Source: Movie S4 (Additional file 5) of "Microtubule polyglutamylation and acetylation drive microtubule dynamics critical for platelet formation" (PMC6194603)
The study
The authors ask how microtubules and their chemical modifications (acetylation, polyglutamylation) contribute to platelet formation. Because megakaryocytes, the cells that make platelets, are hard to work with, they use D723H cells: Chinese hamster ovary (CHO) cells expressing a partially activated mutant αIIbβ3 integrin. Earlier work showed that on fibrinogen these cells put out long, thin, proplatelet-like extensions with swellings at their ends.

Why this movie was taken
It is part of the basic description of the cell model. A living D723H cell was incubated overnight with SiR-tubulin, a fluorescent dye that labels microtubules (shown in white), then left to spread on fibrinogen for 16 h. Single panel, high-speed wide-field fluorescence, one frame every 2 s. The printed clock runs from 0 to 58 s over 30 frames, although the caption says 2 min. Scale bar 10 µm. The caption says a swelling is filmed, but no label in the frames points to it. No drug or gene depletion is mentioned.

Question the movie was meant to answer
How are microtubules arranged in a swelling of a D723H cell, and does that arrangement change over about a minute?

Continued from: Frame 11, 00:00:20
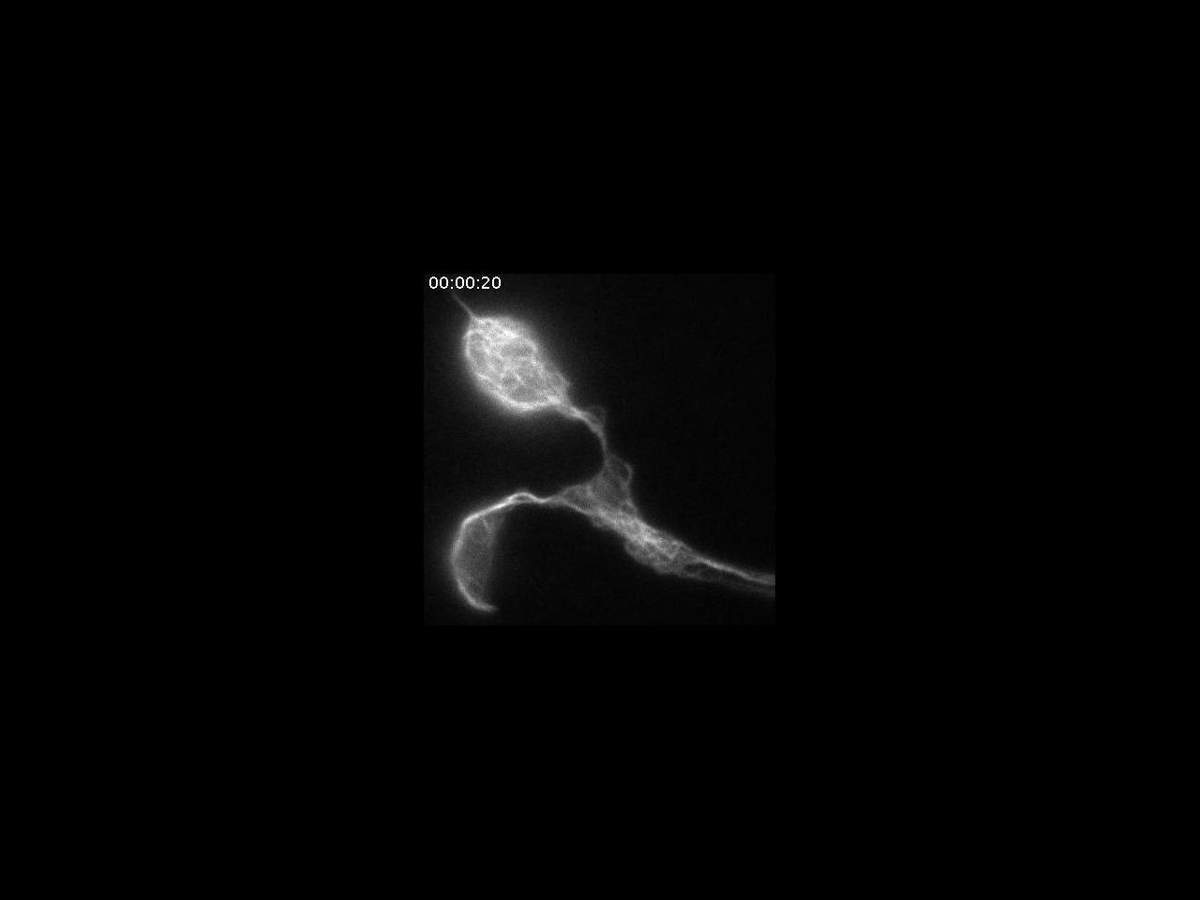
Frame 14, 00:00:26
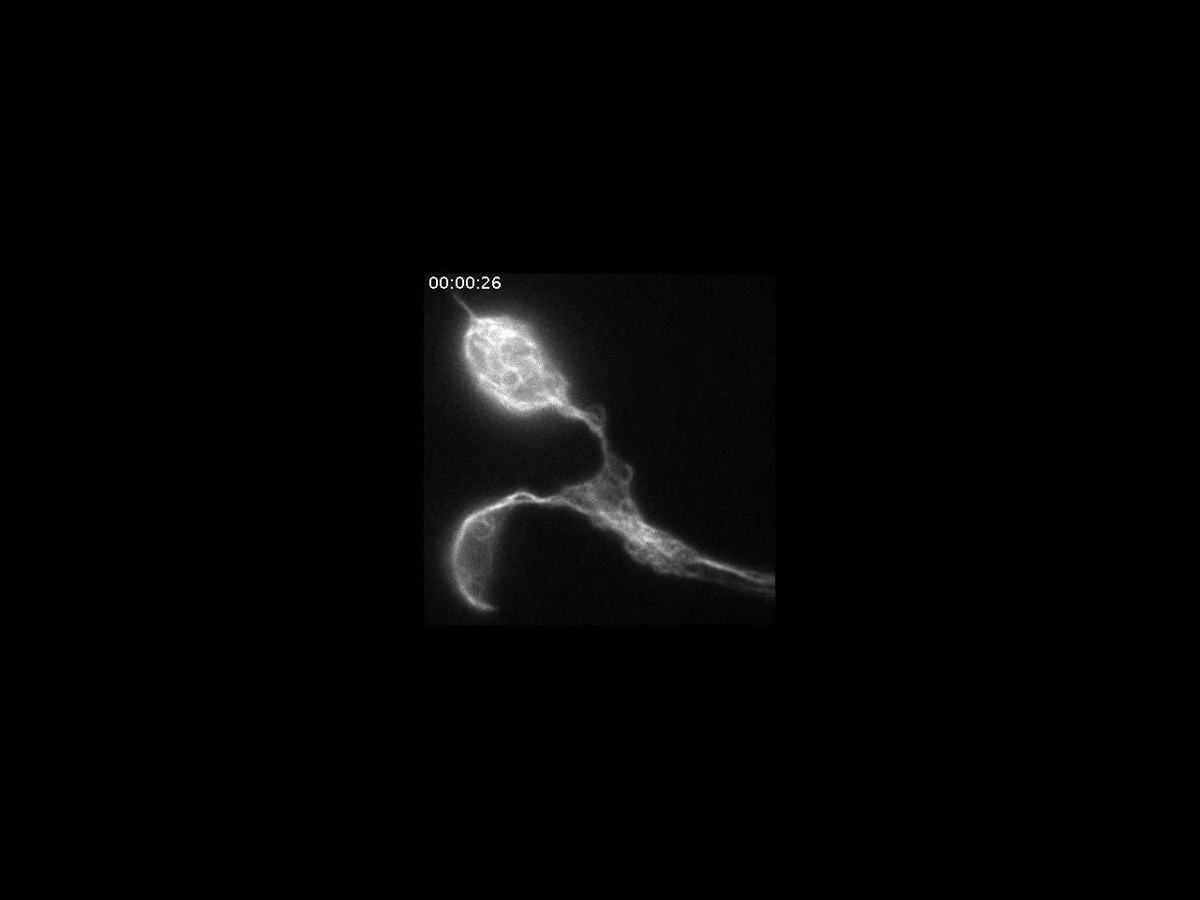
The thin microtubules in both swellings bend into small, tight loops over these 6 s, while the thick bundles keep their course. In the curved swelling, the narrow V near the neck opens into a forked, curved strand by 22 s, outlines a loop by 24 s and is a nearly closed ring, roughly 1-1.5 µm across, at 26 s. The ring encloses about the same space as the loop seen at 14 s, so filaments are probably closing again around a lasting opening. EB3 comets in a companion recording of such a swelling advance at roughly 0.1-0.2 µm/s, so growth would add only about 1 µm in 6 s, well under half the ring's circumference. Existing filaments therefore probably buckled or slid, perhaps driven by motors or wrapped around a vesicle.

In the rounded swelling, the straight strand beside the small gap bows outward until the rim is round. The gap stays in place, which still fits an organelle excluding microtubules, though focus may sharpen its outline. Neither ring is a marginal band: both are small and internal, and the edge arc stays open.

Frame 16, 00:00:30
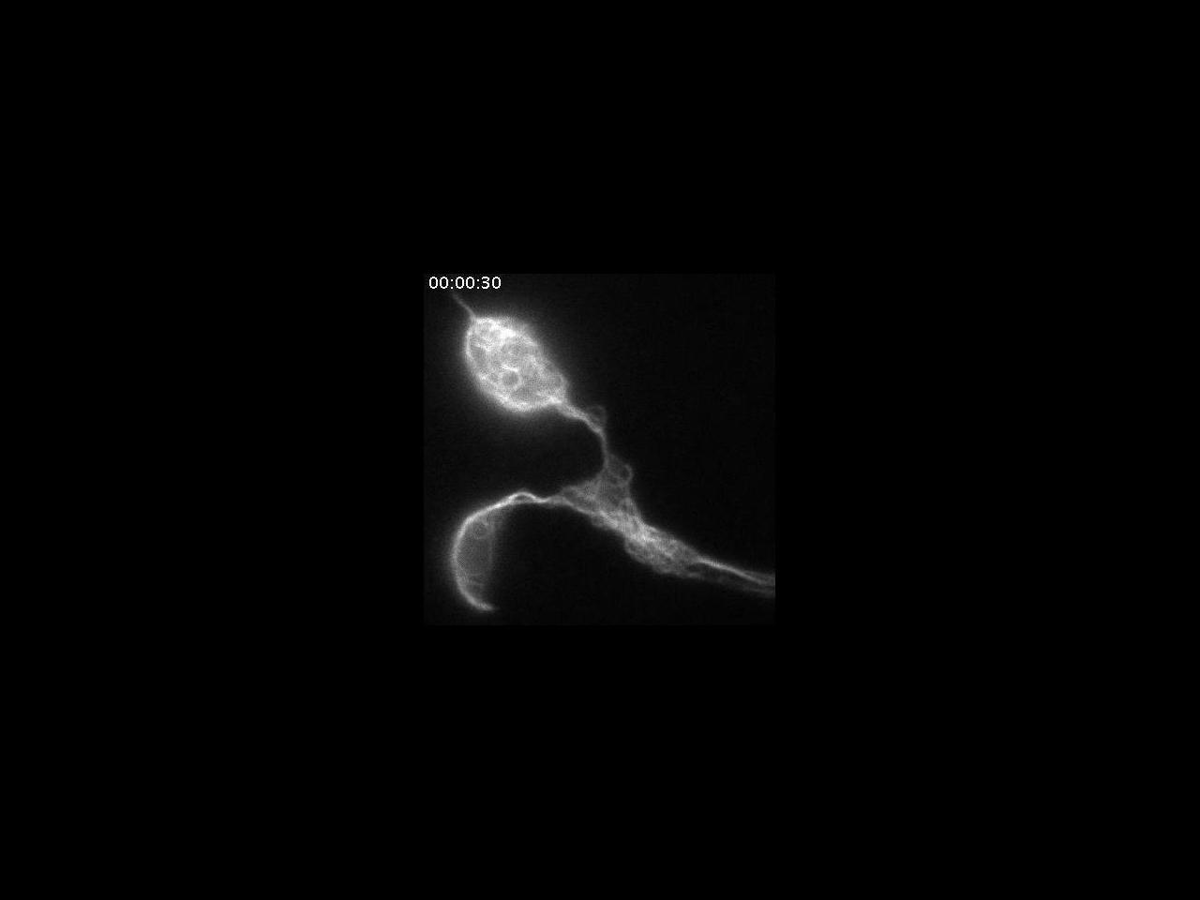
The thin microtubules hold rounded loops instead of passing quickly through them, while the thick bundles stay put. In the rounded swelling, the gap near the edge bundle has kept its place since about 4 s, and its rim sharpens into an almost complete ring by 30 s, with a short, bright strand lying against its deeper side from 28 s. That fits flexible filaments draped around a rounded organelle or vesicle, although focus may sharpen the outline and no organelle is labelled.

The curved swelling's small ring softens at 28 s and is crisp again at 30 s, in about the place where a loop stood at 14 s. That persistence favours filaments held around an object over a passing buckle. Near the arc's free end, the fine oblique strand seen there since 18 s gives way to short, more transverse strands reaching in from the edge bundle, as a filament swinging on its attachment could do. Small loops also stand out near the rounded swelling's far process at 30 s and may be coming into focus. The edge arc remains open.

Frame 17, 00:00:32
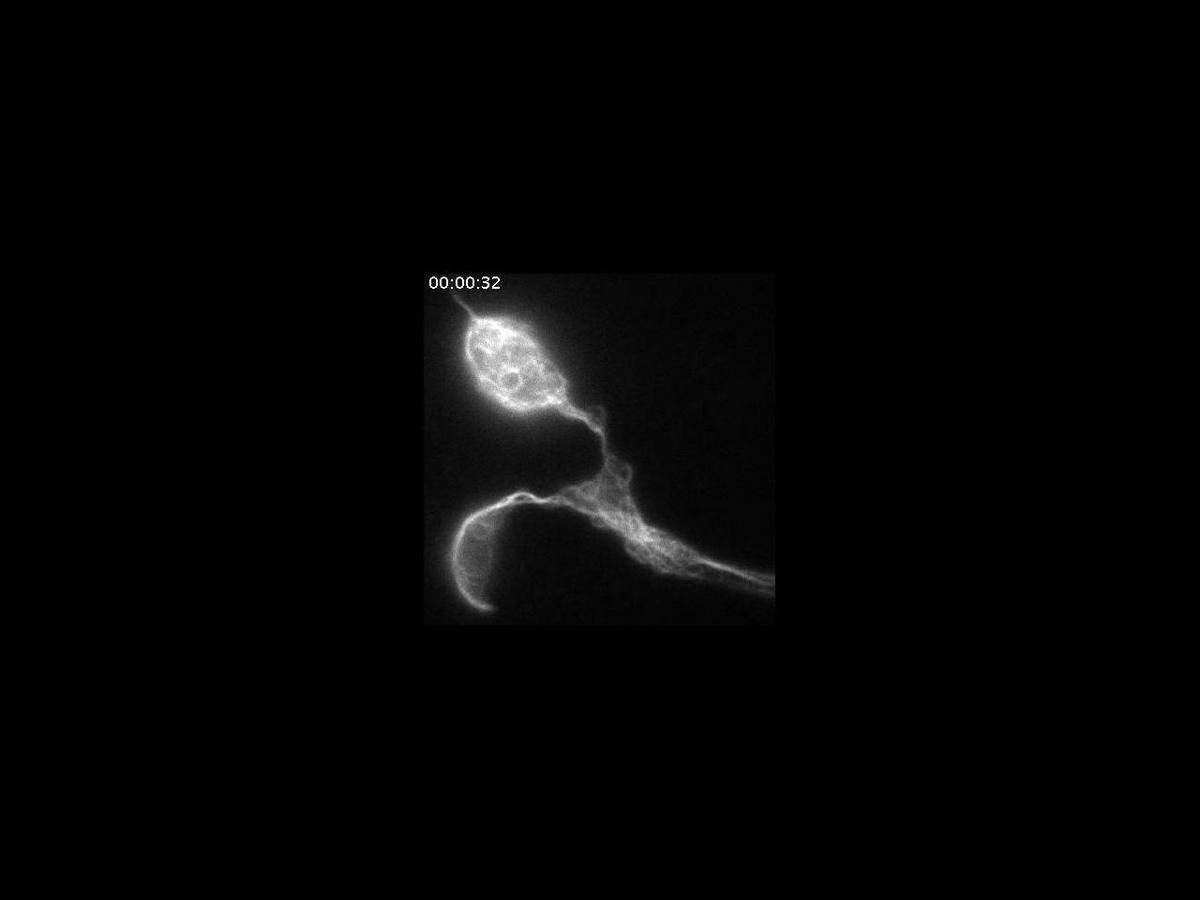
The thin microtubules keep flexing within the fixed bundle frame, but the clearest loop in the rounded swelling is holding its form. Its rim stays nearly complete around the same gap, while the short bright strand on its deeper side changes from an oblique line to a compact cap against the rim. A filament or small bundle settling around a rounded organelle would look like this, though a slight tilt in focus could too. The wedge-shaped gap between this ring and the neck fills with haze, and a strand separates from the inside of the edge bundle, so its neighbours are less stable.

In the curved swelling, the small ring near the neck flattens, with curved strands still lying on both sides of its dark centre, as a loop squeezed or tilted would look. The transverse strands near the arc's free end are weaker but still present, so they are more than a one-frame flicker. The arc itself remains open.

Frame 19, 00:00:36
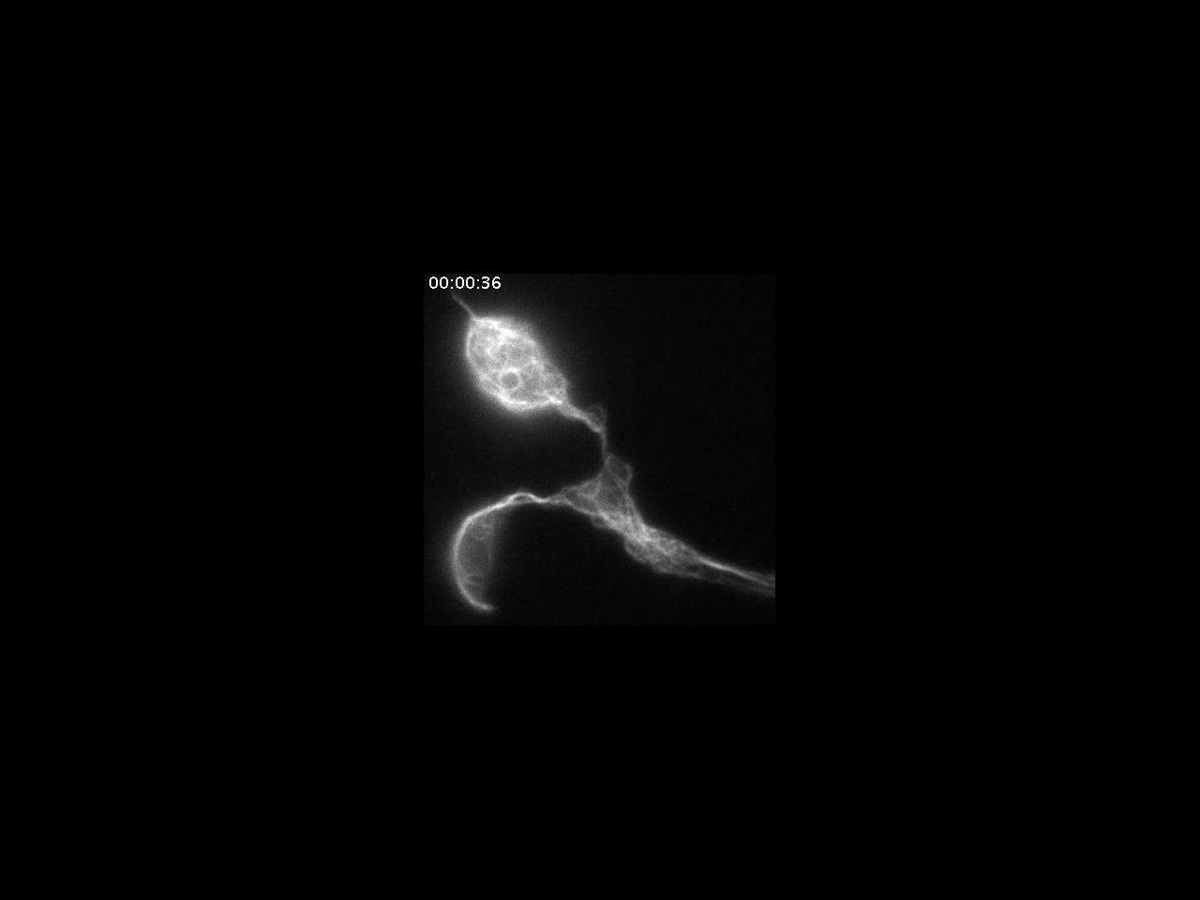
The thin microtubules keep flexing, but the rounded swelling's ring has held its place and near-complete rim from 30 to 36 s, longer than most of the strands around it. The cap on its deeper side remains at 34 s and blends into a more even rim by 36 s, as filaments settling around a rounded organelle or vesicle might do. Gaps beside it also look rounder, and a strand splits inward from the bundle entering at the neck. Near the far process, by contrast, the angular strands dissolve into haze and bright patches, so stability is local.

In the curved swelling, the small ring near the neck is rounder again at 34 s and softer by 36 s, and the cross-strands near the free end stay in place, so filaments are probably held at both sites while they flex or shift in focus. At the branch point, long filaments sharpen as the widened shaft blurs. The thin shaft leading to the rounded swelling dims by about 10% while a short oblique bundle stands out at its base, which may be filaments shifting depth there. The edge arc remains open.

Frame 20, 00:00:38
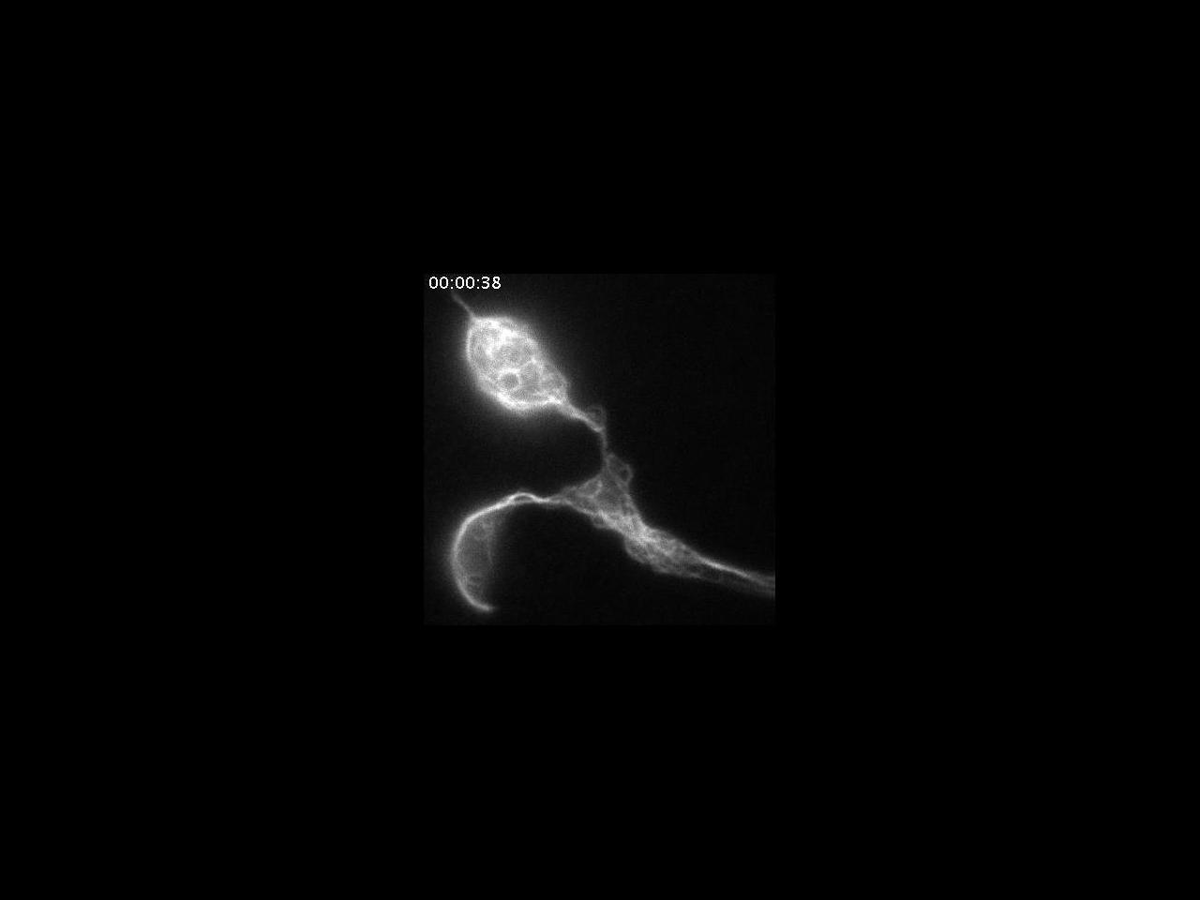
The thin microtubules keep flexing, and in the rounded swelling the strands beside the persistent ring now resolve into a shared framework. The ring holds its place, though its rim looks slightly more angular. An oblique strand runs from it to a bright junction deeper in the swelling, then a fainter one turns back toward the neck, enclosing the neighbouring gap that looked hazy at 36 s. Filaments or small bundles stretched around closely packed organelles could produce such adjoining compartments, but a small focus change could also reveal strands already there.

At the branch point, a hooked strand stands out in the pocket toward the curved swelling and a small loop sharpens at the opposite corner, while the long filaments between them blur. In the curved swelling, the small ring near the neck is still outlined, the cross-strands near the free end persist, and a thin line is clearer along part of the concave side. It does not visibly join the edge arc's free end, so the array is still open.

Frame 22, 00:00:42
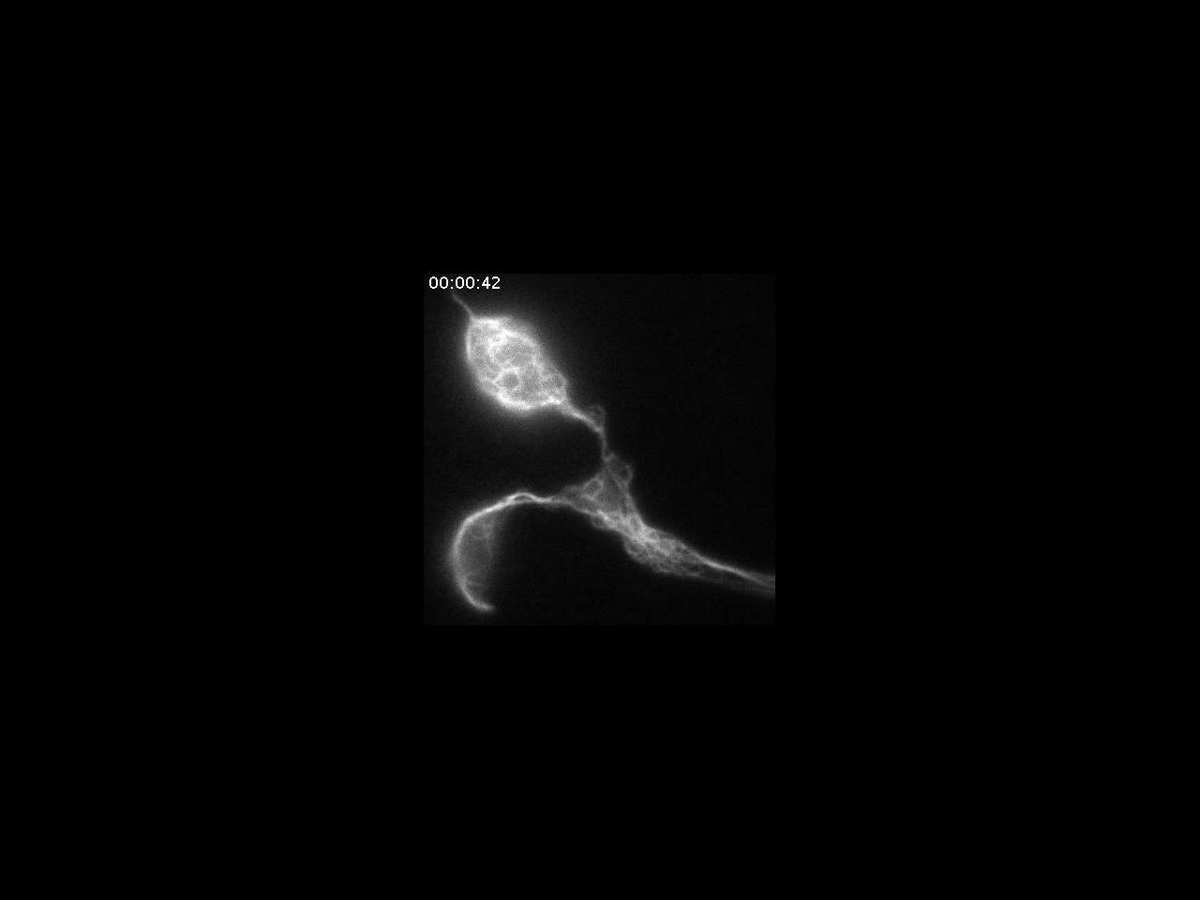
The thin microtubules keep flexing around a fixed frame of thick bundles, and the branch point now forms a loop stepwise. The hooked strand in its pocket toward the curved swelling rounds up at 40 s and is a nearly closed ring, roughly 1-1.5 µm across, by 42 s. A filament or small bundle bending round on itself or around a vesicle would do this, although nearby strands also sharpen, so focus may help.

In the rounded swelling, the persistent ring stays in place, but by 42 s its rim is drawn to a corner facing the edge bundle, where short strands meet it. Filaments crossing or pulling there could shape it so. The framework beside it dissolves into haze, so the adjoining compartments I described at 38 s were short-lived or only briefly in focus. The lobe beside the neck gains a rounded loop, clear at both 40 and 42 s. The curved swelling's concave-side line fades, and its edge arc remains open.

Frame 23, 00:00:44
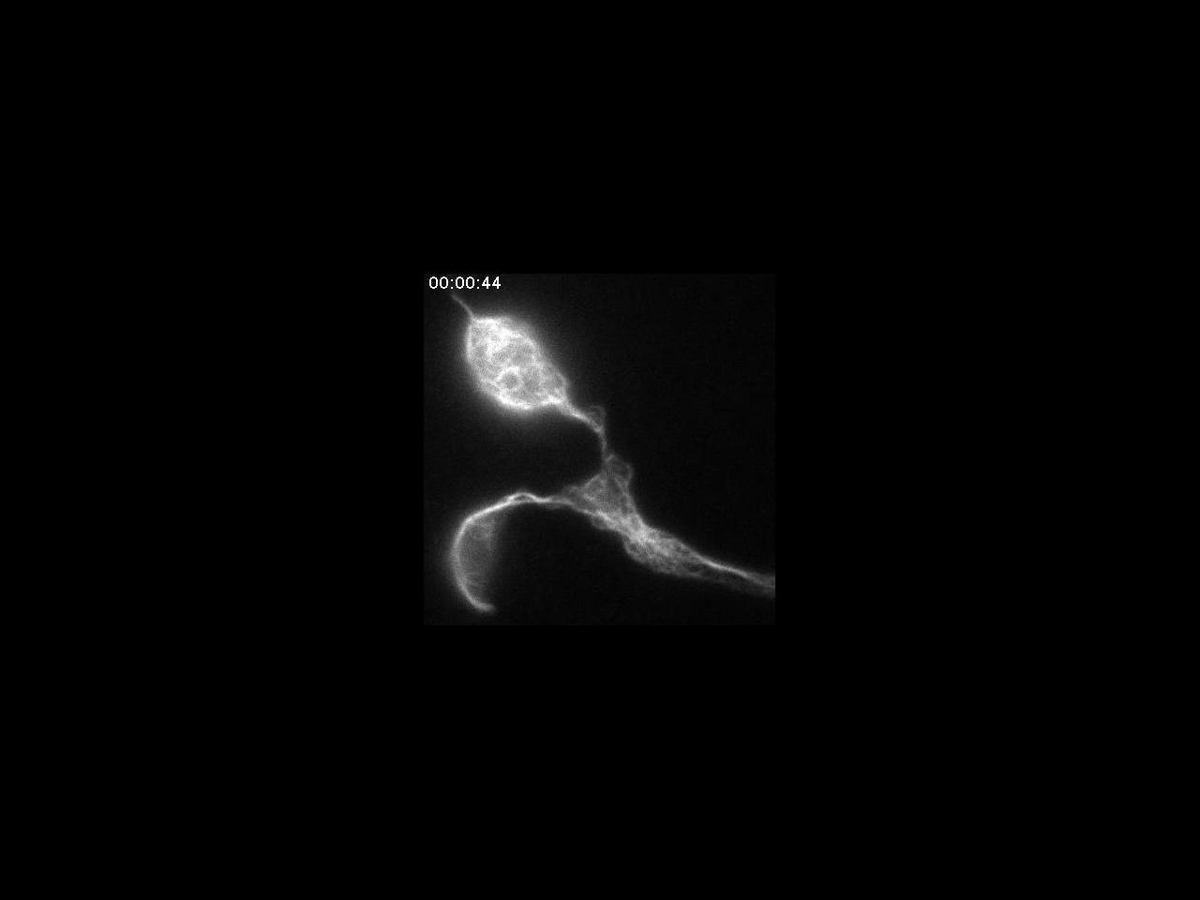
The thin microtubules keep flexing within the fixed bundle frame, and the loop at the branch point has already lost its round form. The nearly closed ring of 42 s becomes an angular pocket within 2 s, still outlined along its outer edge but crossed by short oblique strands and haze, while the pocket at the opposite corner, toward the rounded swelling, becomes more clearly outlined. A bent filament partly springing open would do this, as would a slight focus shift, so the round shape is brief even if the pocket remains.

The rounded swelling's ring behaves differently: it keeps its place, its corner toward the edge bundle and an even brighter deeper rim. Its steady form while nearby loops change shape still favours filaments held around something, probably an organelle. The neck lobe's loop softens, so its crisp outline was short-lived. In the curved swelling, the concave-side line fades, but the small ring near the neck and the cross-strands near the free end remain. The edge arc keeps its path and is still open.

